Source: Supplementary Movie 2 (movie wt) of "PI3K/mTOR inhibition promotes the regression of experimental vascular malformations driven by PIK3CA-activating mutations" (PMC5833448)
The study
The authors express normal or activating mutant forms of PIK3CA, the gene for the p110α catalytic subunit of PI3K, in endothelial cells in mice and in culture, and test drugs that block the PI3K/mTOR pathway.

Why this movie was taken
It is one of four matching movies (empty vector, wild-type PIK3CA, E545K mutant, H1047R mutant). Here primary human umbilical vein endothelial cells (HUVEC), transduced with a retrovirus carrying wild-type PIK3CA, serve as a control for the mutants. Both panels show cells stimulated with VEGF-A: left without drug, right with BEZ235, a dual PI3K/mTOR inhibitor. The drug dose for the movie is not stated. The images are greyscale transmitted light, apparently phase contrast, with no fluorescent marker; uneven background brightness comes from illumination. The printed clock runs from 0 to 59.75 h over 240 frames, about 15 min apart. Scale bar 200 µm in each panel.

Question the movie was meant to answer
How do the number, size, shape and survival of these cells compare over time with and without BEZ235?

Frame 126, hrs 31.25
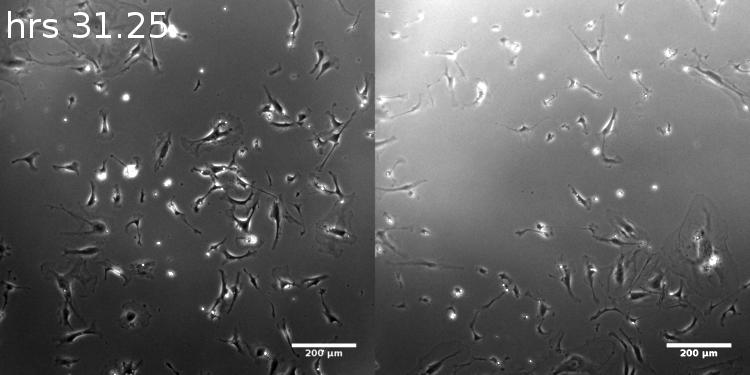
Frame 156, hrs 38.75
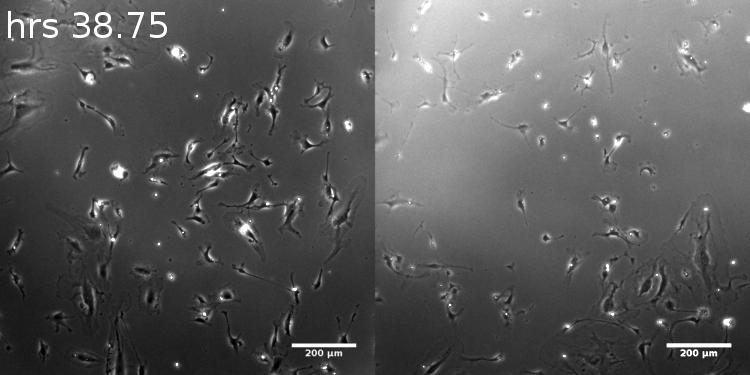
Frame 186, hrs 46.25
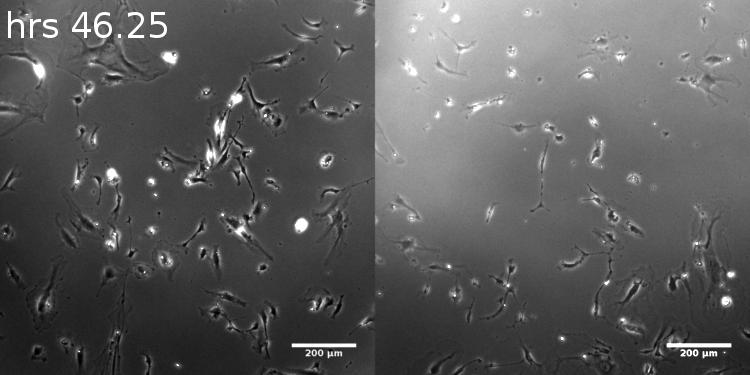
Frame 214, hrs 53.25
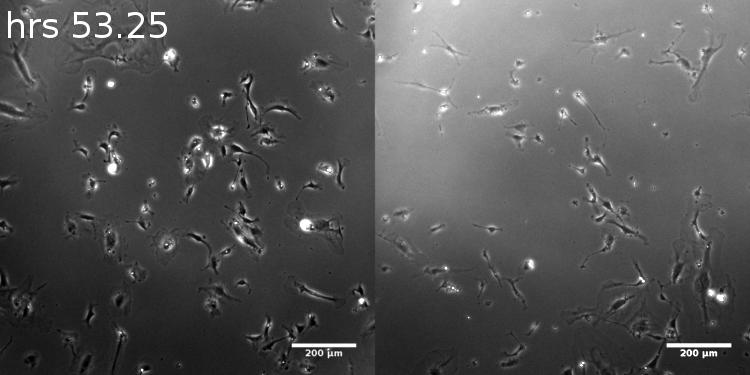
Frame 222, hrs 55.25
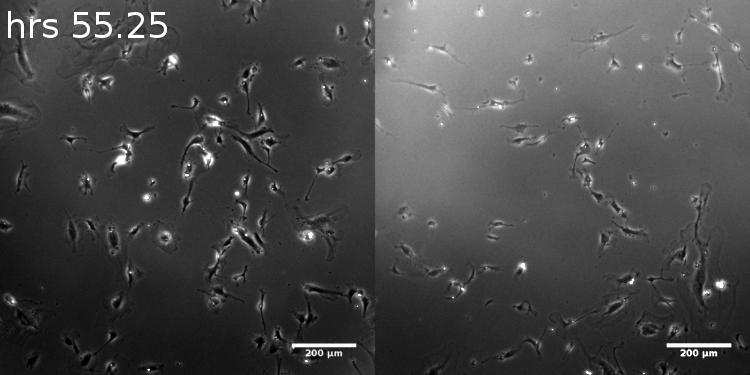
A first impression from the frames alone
A failed round cell seems to be taken up or dismantled on a living endothelial neighbour. Seen: the lower-central sphere, round since about 7 h, lies against a spread cell by 31-32 h. A bright mass then stays on one elongated cell from about 35 to 47 h, shifts along its length, shrinks by 49.5 h and is gone as a sphere by 51 h. The elongated cell remains spread, with bright granules or clear bodies, to 59.75 h. Established: endothelial cells can engulf apoptotic cells. Inference: slow efferocytosis, or an entosis-like process, would remove failing cells without visible detachment and would make attached-cell counts a poor measure of death. The notes treat sphere and host separately. Phase contrast cannot tell inside from on top, and identity is followed at sampled frames only.

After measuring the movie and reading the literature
A living vessel cell may absorb a dead neighbour
In one of five long-lasting round bodies followed closely, a round, grainy and apparently failing vessel-lining cell was caught by one living neighbour at about 32 hours and lost its round shape on or in that cell by about 50 hours; such uptake is already known for these cells, and this movie cannot show whether the body was dead or truly inside.

The tests that would decide this finding cannot be run here: there is no z-stack, no death marker and no acidification dye. What follows is one tracked history. Of five round bodies followed closely, one was lost on a living cell, one is ambiguous and three were not taken up.

In the untreated wild-type PIK3CA panel, a HUVEC rounds up at 6.75 h and stays bright for a day. Followed at 15-min frames, the track is unbroken and the body does not float away; no frames are duplicated.

Three details change the first reader's account. Contact does not begin at 31-32 h: from 8 to 30 h several motile cells reach, underlie or pull the sphere. The sphere turns granular at 28-30 h, before its final host meets it at 32 h; its sphere-scale signal falls from about 120 to about 95. 'Gone by 51 h' holds for shape only: bright area does not fall steadily, and brightness returns at 54-57 h. That signal is close to the brightest 5% of other cells from 29 h, and within their range from about 49 h.

From 32 to 50 h the bright mass stays with one spread, motile cell. At 36-37 h another cell pulls on it and a fragment is left. The mass then shifts about 60 µm along a fixed axis and back, appearing on either side of the dark body; part of this is host movement.

The best reading is capture of a failing cell by a living one, then engulfment or dismantling at its surface; the movie cannot choose between these. A live sphere that respreads under or over a neighbour is not excluded: a thin skirt is seen at 31-32 h and two staggered dark segments at 46-53 h. Entosis is unlikely.

In the same movie one sphere sat against a flat cell for about 4 h and was left behind, and another was handled to the end without uptake. Of three other movies, H1047R untreated holds the ambiguous case and E545K untreated a counter-example.

The source paper's text, legends and Figs 2, 5 and S3 say nothing about it. The biology is known: first-passage HUVEC internalise dead HUVEC at about 5% (PMC6695441). What is left is a caution from one case, an inference: some round bodies may vanish without detaching, so counts of floating cells could miss some deaths. Interest is low.

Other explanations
1. The body stays on or against the host, is dragged by membrane flow, flattens and lyses: 0.35. For: it lies outside the dark outline at f136-152, another cell can pull it, and another main-movie sphere, at about (306,238), sat against a flat cell at f204-220 and was then left behind as a granular body. Against: retained about 18 h and seen on both sides of the dark body.

2. A live sphere respreads, so the 'host' is two overlapping cells: 0.22. For: thin skirt at f126-131, two dark segments at f186-213, and bright round cells elsewhere that spread again (empty-vector BEZ235 and H1047R BEZ235). Against: granular from 28 h, bright mass distinct from the dark body for about 15 h, one dark body at f235-240.

3. Entosis (a live cell invades the host): 0.03. Against: granular before capture, and the other cell moves onto it.

4. Tracking swap or phase halo explains the main event: 0.05. Against: 15-min tracking to about 48 h. After about 50 h the remaining brightness may well be ordinary halo.

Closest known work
Nearest: PMC6695441 (opened), Non-professional phagocytosis: a general feature of normal tissue cells. Same: first-passage HUVEC take up homotypic dead cells, 5.1% cell-in-cell with dead prey against 0.3% with viable prey. Differs: dead cells were supplied and scored by staining. Left as new: only one unlabelled 50-h history of a spontaneously rounded cell, with enclosure unproven.

PMC7864402 (opened): uptake of heat-killed cells by normal lines within 1-4 h; faster, no endothelial passage found.

PMC7648987 (opened): senescent fibroblasts and pancreas carcinoma cells engulf necrotic cells but are not engulfed in vitro; not endothelial.

PMC6031709 (opened): microglia clear apoptotic endothelial cells in zebrafish brain; different clearer.

Abstract openings only: PMC5712531 (endothelial cells long known as non-professional phagocytes), PMC11024847 (MerTK efferocytosis in aortic endothelium), PMC3312890 (astrocytes collect and engulf dead cells).

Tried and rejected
Bright-pixel area as a digestion curve: rejected, it does not fall steadily and rises to 177-191 px late. Sphere-scale LoG against other cells: the decline is real, but values are near the 95th percentile of controls from f116 and inside it late. Fixed-axis kymograph: shows shifts but does not remove host displacement; a host-frame version was not run. Census of bright bodies lasting at least 8 h in all four movies (an earlier attempt, a check, returned nothing): rejected as a rate, since it mixes halos and spliced tracks. No comparison of BEZ235 with untreated cells is claimed.

